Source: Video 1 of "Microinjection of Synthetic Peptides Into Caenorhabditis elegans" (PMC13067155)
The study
A methods paper describing how to inject chemically synthesized peptides directly into individual C. elegans, so that the effect of one peptide can be tested at a chosen time. Worms are immobilized on a dried agarose pad under liquid paraffin and injected on an inverted microscope with a micromanipulator and a pressure microinjector.

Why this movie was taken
It demonstrates the injection step, aimed at the head region near the terminal bulb of the pharynx. It is a single-panel, transmitted-light colour view; the setup described uses DIC optics and a 40× objective. The glass needle comes in from the right. There is no fluorescent marker: the peptide-containing solution is stained with bromophenol blue to make it easier to see, and a slightly larger volume than the standard (roughly 100 fL) was delivered. The peptide, worm genotype and age are not stated for this movie. No clock or scale bar is visible in the frames supplied, and the frame interval is not given; needle tip openings are typically about 1 µm.

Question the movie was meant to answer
How are the needle and worm positioned and moved during an injection, and what can be seen of the solution and the surrounding tissue?

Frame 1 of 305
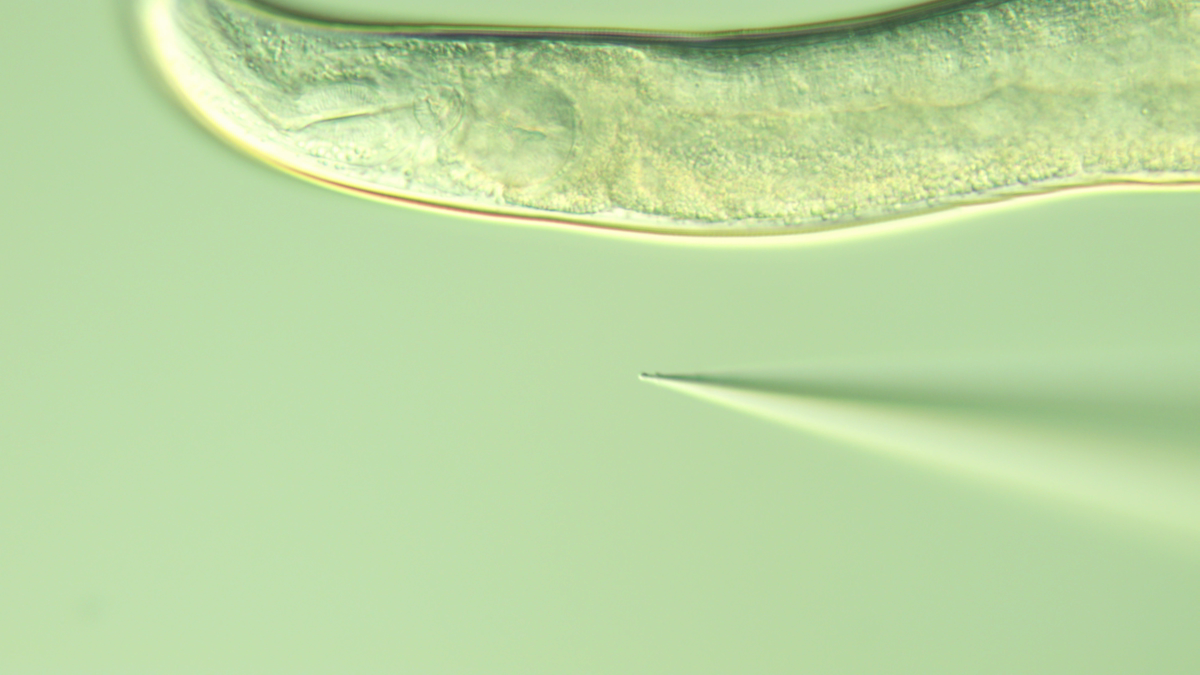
The worm is a pressurised tube: a collagen cuticle, hypodermis and body-wall muscle enclose the fluid-filled pseudocoelom, which bathes the pharynx, neurons and intestine. The pharynx is a muscular pump whose rounded terminal bulb crushes bacteria and passes them through a valve into the gut. Here the bulb lies just behind the bent head, with the narrower pharynx in front of it. Behind it the intestinal cells begin, packed with refractile granules, probably a mix of lipid droplets, yolk and lysosome-related gut granules, around a lumen visible as a thin wavy line.

Because the pseudocoelom has no internal walls sealing off the head, a peptide released near the bulb could reach many tissues directly, bypassing digestion in the gut and the nearly impermeable cuticle. Injection therefore sets when exposure starts, and bromophenol blue should show where the fluid goes, although the small dye may spread differently from the peptide.

At this point the animal is intact. The needle tip sits clear of the body wall, behind the level of the bulb; the cuticle runs smooth and undented, the granules reach close to the body wall, and no dye is evident in the tissue. One frame cannot show whether the pharynx is pumping or how firmly the agarose holds the worm.

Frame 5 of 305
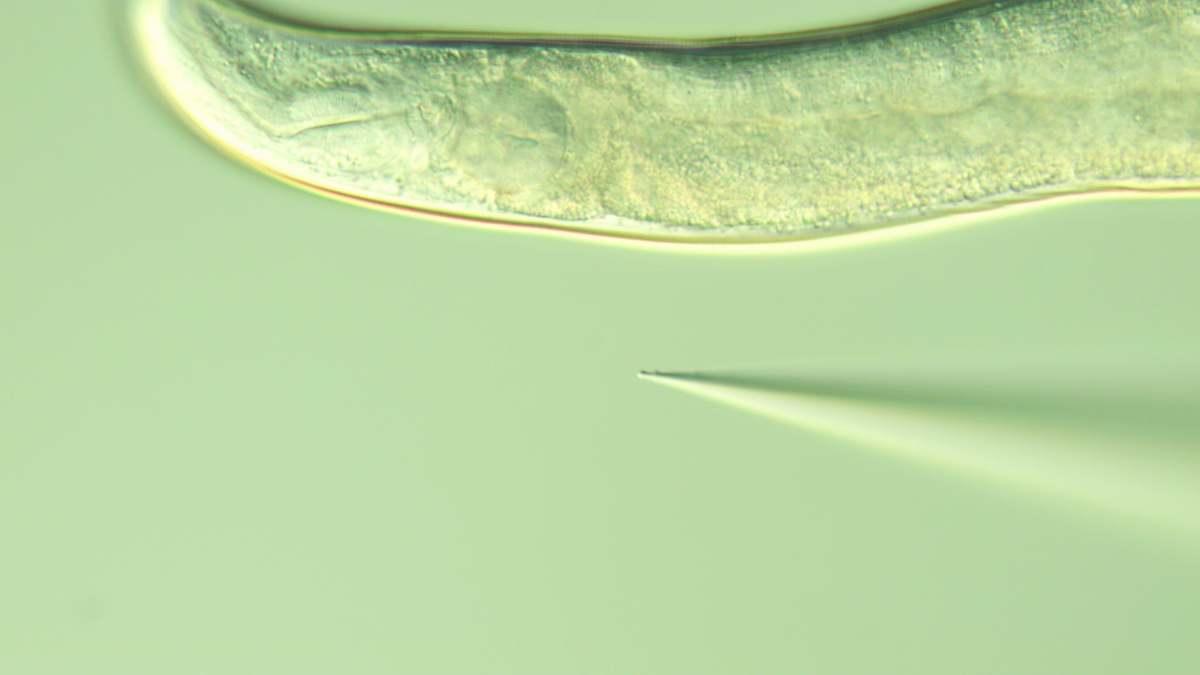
The worm is being carried as one piece slightly closer to the needle, with no sign that it is moving itself. Only the latest frame gives a fresh view; those before it repeat the first, so the earlier stillness says nothing about the animal. In that view, head, pharynx and intestinal granules have all shifted by the same small amount, headward and toward the tip, while the needle stays in place. A worm using its body-wall muscles would shorten one side and lengthen the other, changing its curve, yet the head bend is preserved. A small stage adjustment is therefore the likely cause, and the pad appears to be holding the animal well, though slight sliding cannot be excluded.

The straight pharyngeal lumen is flanked by fine cross-striations, consistent with the radial filaments of pharyngeal muscle. In C. elegans these pull the lumen open during each pump; here no clear opening is seen, but two separate views with unknown timing cannot show that pumping has stopped. The body wall remains undented and the tissue free of visible dye.

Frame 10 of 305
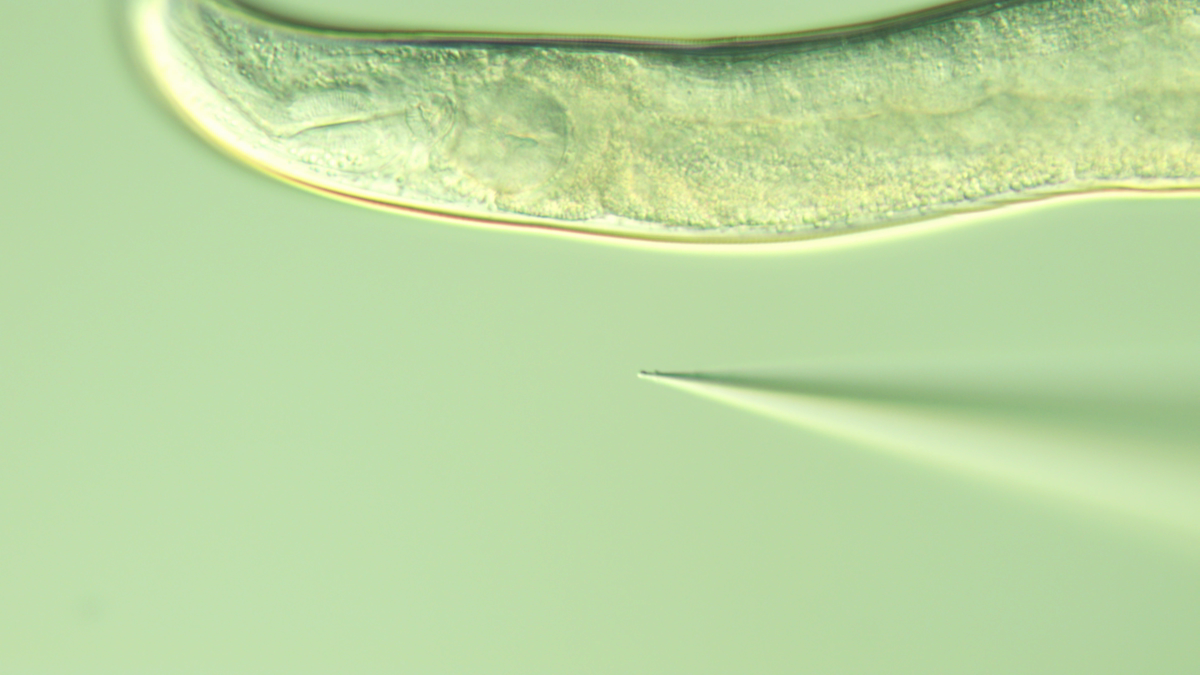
The worm shows nothing new here, because the same view is repeated from frame to frame. The unchanged head bend, pharyngeal lumen, terminal bulb and intestinal granules therefore do not show that the animal is resting, and they cannot tell whether the earlier shift was a stage adjustment, a slow slide or a muscle-driven movement.

The same limit applies to the pharynx. Feeding worms typically pump several times a second, while worms off food pump less, so a quiet pharynx would be unsurprising on a bare pad; but a pump could not be seen in a repeated picture. What this view does show is that the tip is still clear of an undented body wall and that no dye is evident in the tissue or spreading from the needle, so there is no sign that peptide exposure has begun.

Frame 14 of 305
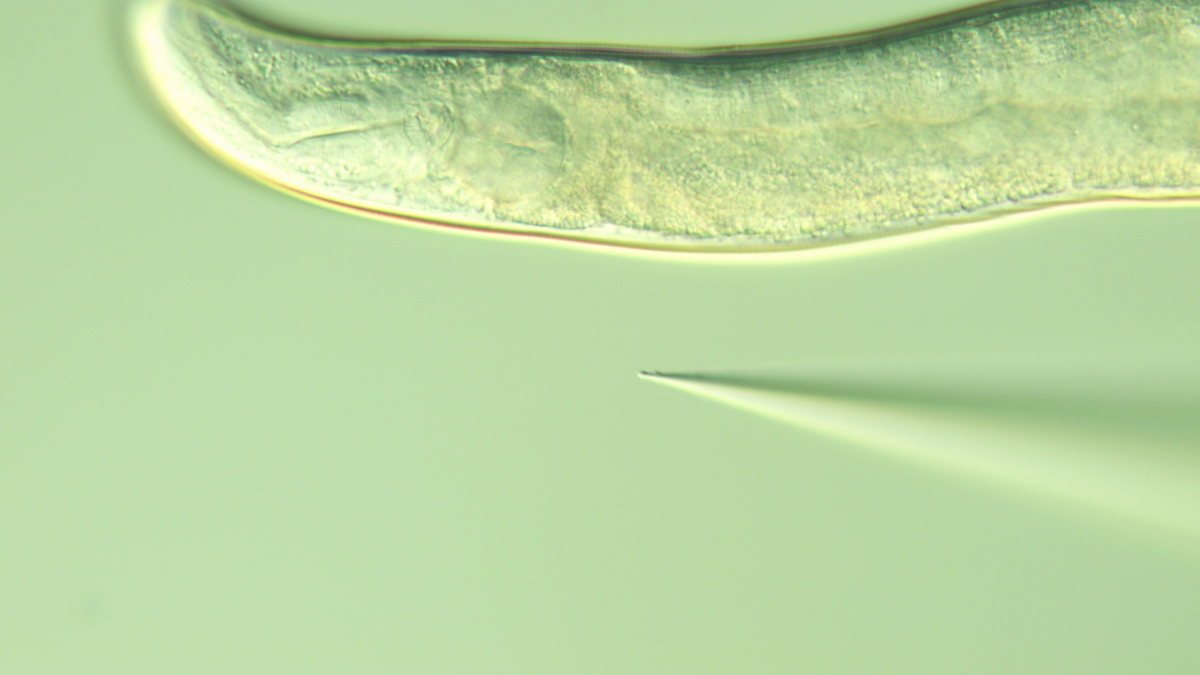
The worm is carried toward the needle as a rigid body. There is one fresh view in this interval, and in it the head, terminal bulb, intestinal granules, gut lumen and both body walls have all moved by the same distance, almost straight toward the tip. Nothing bends or pivots: a contraction of body-wall muscle, or a trunk swinging on the agarose, would have moved one part more than another. A stage movement fits best, with the pad holding head and trunk equally. The frames after this step repeat the same picture, so they cannot show whether the worm then settled.

The short slit in the centre of the terminal bulb is probably the grinder, the cuticle plates that crush food. It looks the same before and after the step, but two views cannot rule out pumping between them. The needle has not moved, the cuticle is undented, and no dye is evident in the tissue.

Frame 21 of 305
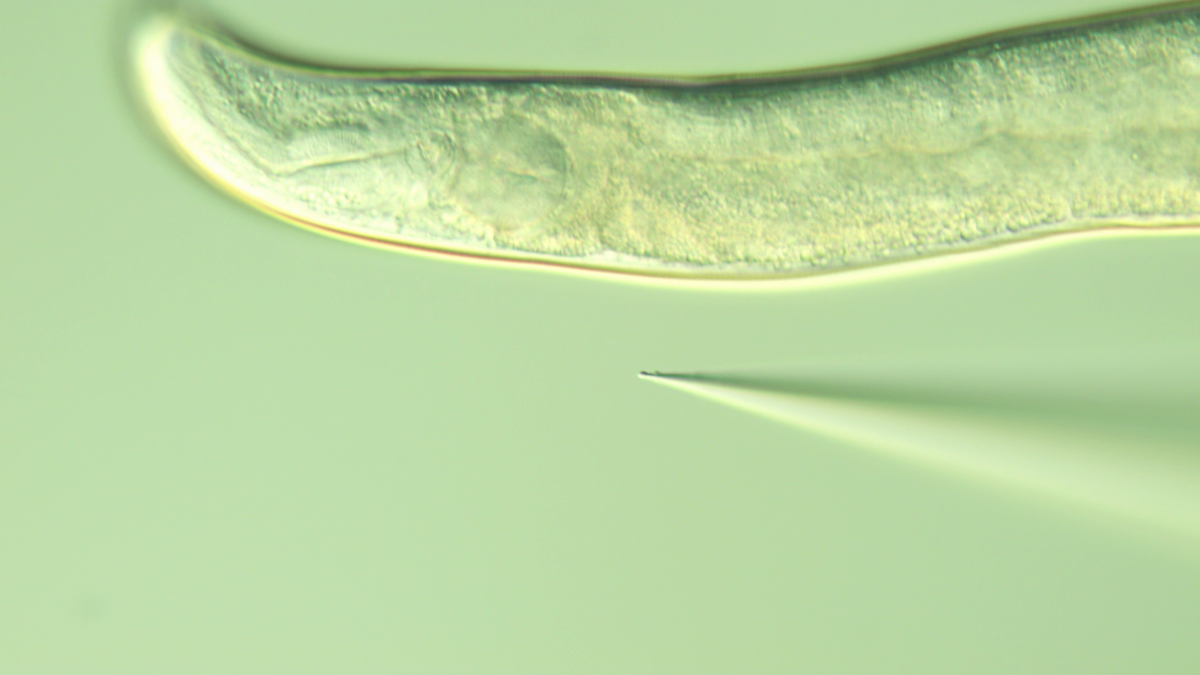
The worm is being carried toward the needle almost as a rigid body. A small step, partly headward, is followed by a larger one that makes up most of the approach. Pharyngeal lumen, terminal bulb, gut lumen and body wall travel nearly the same distance, and the head bend is kept while the needle tip stays put. This fits a stage movement; body-wall muscle contraction would have changed the worm's curvature.

A thin, pale, granule-free strip separates the anterior intestine from the near body wall. It probably includes hypodermis, body-wall muscle and some pseudocoelom, showing how shallow the fluid space may be: the tip must cross the cuticle and these tissues without piercing the gut. The layer and the granules behind it move together, with no sign of compression. The grinder shows no clear cycle, the cuticle remains untouched, and no dye is visible, so peptide delivery is not yet evident.

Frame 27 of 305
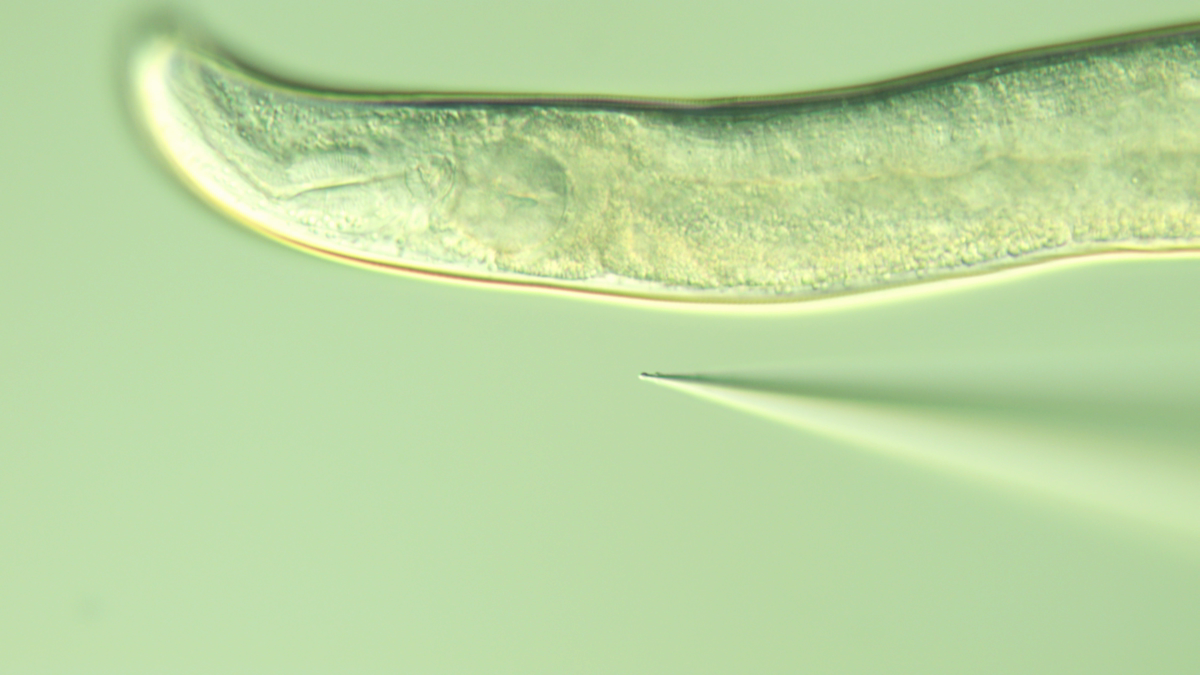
The worm is again carried toward the needle as a rigid body. The one fresh view comes at the end of the interval; the frames before it repeat the last position and do not mean that the animal was resting. Head, terminal bulb, grinder, gut lumen and trunk have moved by nearly the same amount, about as far as in the previous large step and almost straight toward the tip, while the needle stays put and the head bend is kept. A steady stage movement explains this better than muscle contraction. The worm shows no visible escape bending, which is expected because nothing has touched the cuticle.

The pale, granule-free strip widens slightly where the rounded bulb meets the first intestinal cells. This notch is probably a pocket of pseudocoelom, though hypodermis and out-of-focus tissue could contribute. The tip now faces the body wall just behind it, so a shallow entry near this junction might reach fluid without puncturing bulb or gut. The cuticle remains undented, no dye is visible in the tissue, and the grinder shows no clear cycle.

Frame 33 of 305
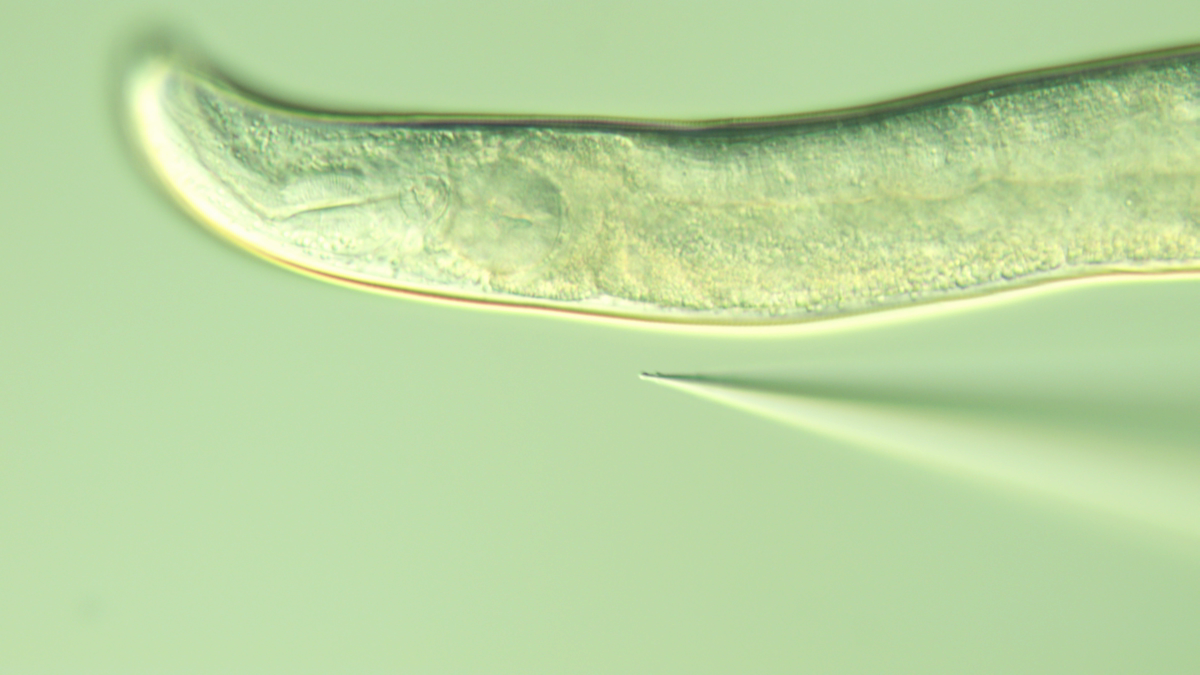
The worm is again carried passively toward the needle, with no sign of moving itself. The only new view is at the end of the interval, and the near-identical frames before it are repeats, not a period of rest. Head, terminal bulb, intestinal granules and the wavy gut lumen all travel nearly the same distance, slightly headward as well, and the head bend is preserved. Body-wall muscle would have changed that curve, so a stage movement remains the best explanation. The grinder slit looks unchanged, but two views say little about pumping.

The headward drift puts the tip a little farther behind the bulb–intestine notch, facing the anterior gut, where the granule-free strip is thinner. Entry here would probably leave less room to reach pseudocoelom without piercing an intestinal cell. The cuticle is still untouched, so the anterior touch neurons, which trigger backing away in free worms, should have had no stimulus from the needle. No dye is visible in the tissue.

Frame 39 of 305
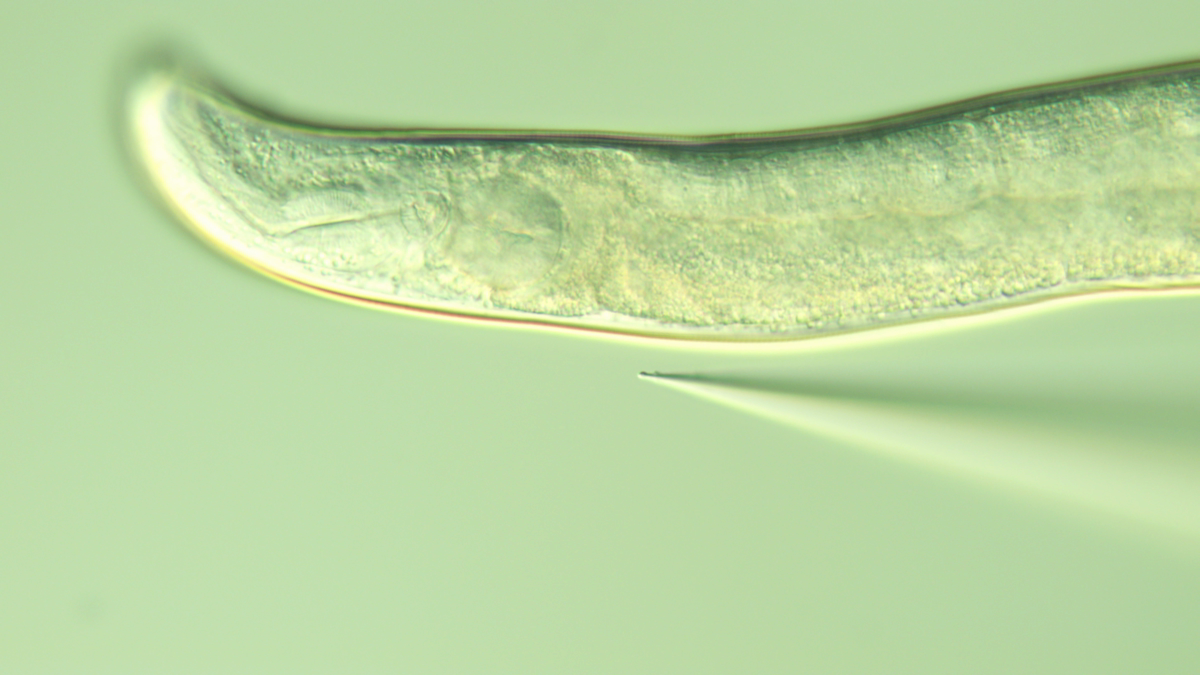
The worm is carried passively toward the needle once more, and the remaining gap to the tip closes by about a third. The single fresh view, at the end of the interval, shows head, pharyngeal lumen, terminal bulb and gut lumen shifted together by similar amounts while the tip stays put. The head bend is kept, so stage movement again explains this better than body-wall muscle contraction. There is almost no movement along the body this time, and the tip still faces the first part of the intestine, just behind the pocket next to the bulb.

The smooth, rounded body wall fits an intact hydrostatic skeleton, in which internal fluid pressure stretches the cuticle and gives the muscles something to work against. That pressure will probably make the cuticle dent before it gives way, and could push fluid back out along the needle. Neither denting nor leakage is visible yet. The intestinal granules keep their arrangement and no dye appears in the tissue, so peptide exposure has not visibly begun.

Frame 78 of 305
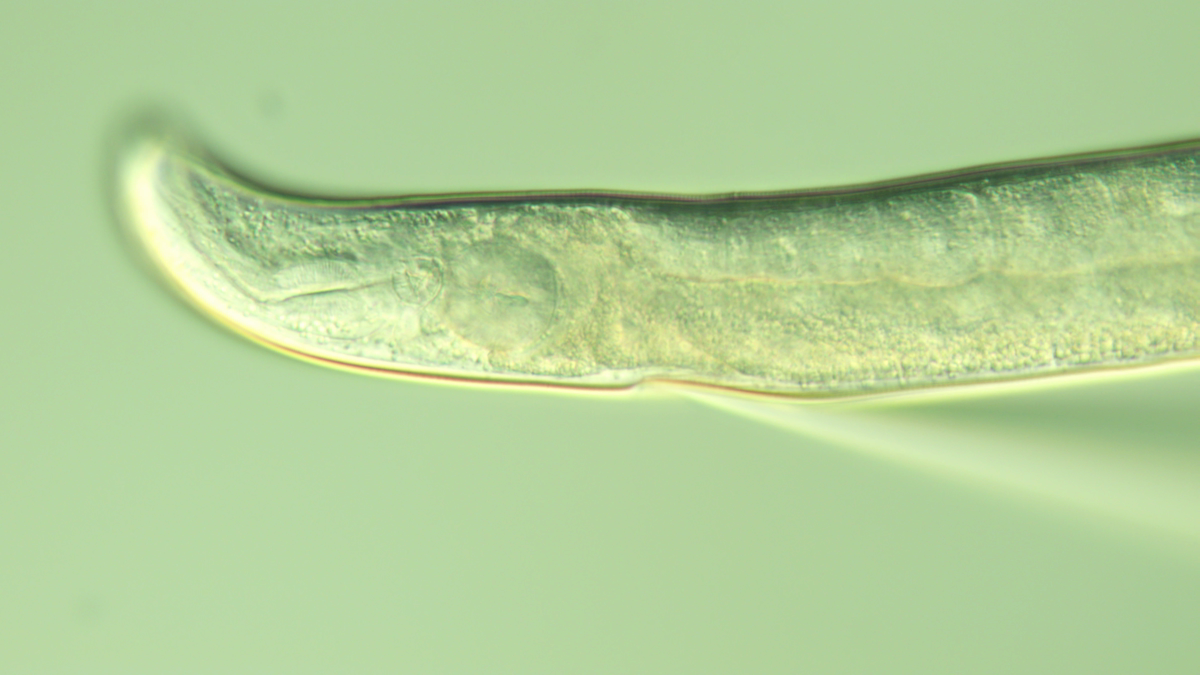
The worm's body wall now meets the needle and dents under it. The animal is carried steadily toward the tip, makes contact about midway through the interval, and by the end the cuticle folds inward at the tip. Head and trunk travel farther than the body near the needle, flattening the trunk's curve, so the worm is probably being bent gently around the point of contact. This supports the pressurised-tube picture: the tough collagen cuticle and fluid-backed tissue yield before breaking. A smooth inward fold does not show that the tip has pierced the wall.

The dent lies at the rear edge of the pale pocket behind the terminal bulb, where a shallow puncture could reach pseudocoelom. Touch neurons are probably being stretched, perhaps opening MEC-4-containing channels, but no escape bending is visible; immobilisation could hide a response. The adjacent intestinal granules remain in place, and no dye enters the tissue, so injection is not yet evident.

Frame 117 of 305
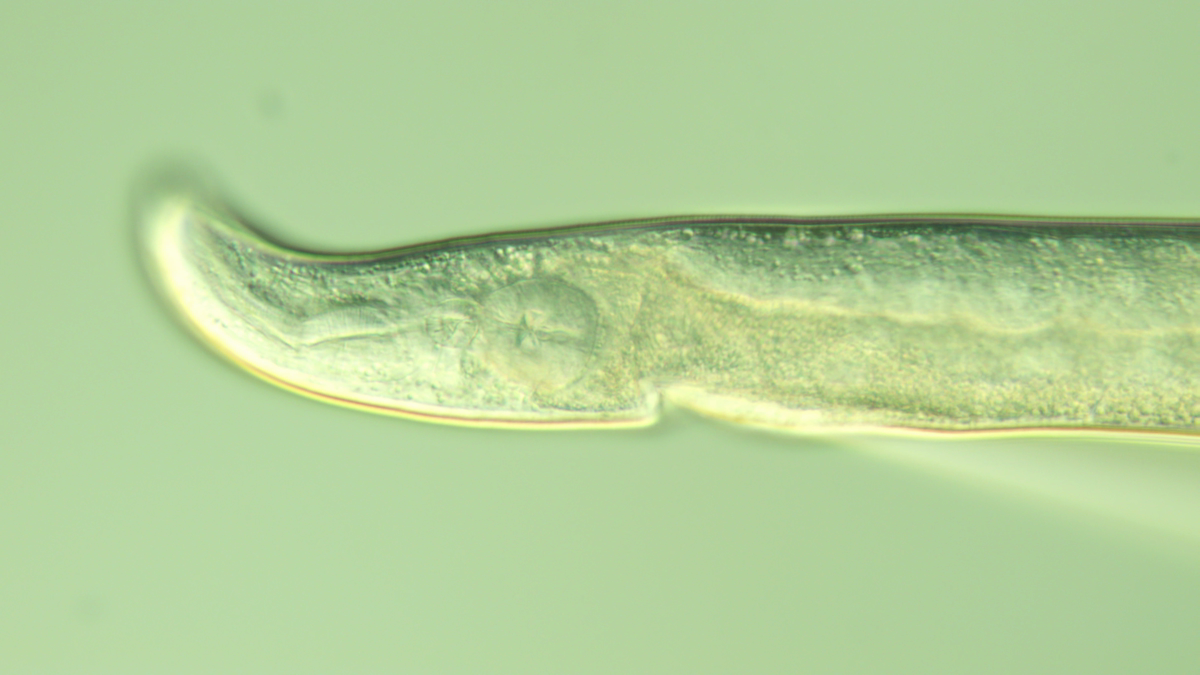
The worm's body wall is being loaded harder, and the shallow dent becomes a sharp, step-like fold. The trunk is lowered steadily past the needle, and its curve straightens, then arches slightly over the contact point. This looks like bending imposed from outside rather than muscle-driven escape, although a muscle contribution cannot be excluded. Late in the interval the body also slides tailward, driving the cuticle against the tip and bringing the bulb closer to the fold. The cuticle just ahead of the tip buckles into a lip, as expected of a tough sheet over soft, pressurised tissue.

The strain reaches inward: the first stretch of gut lumen now slopes away from the needle, so the anterior intestine is probably being displaced rather than pierced. The grinder sharpens into a branched figure, more likely through slight body roll or a focus change than pumping. A pale trough now lies along the needle, but puncture remains uncertain because a fold could hide the tip. No spreading dye or leaking fluid shows that delivery has begun.

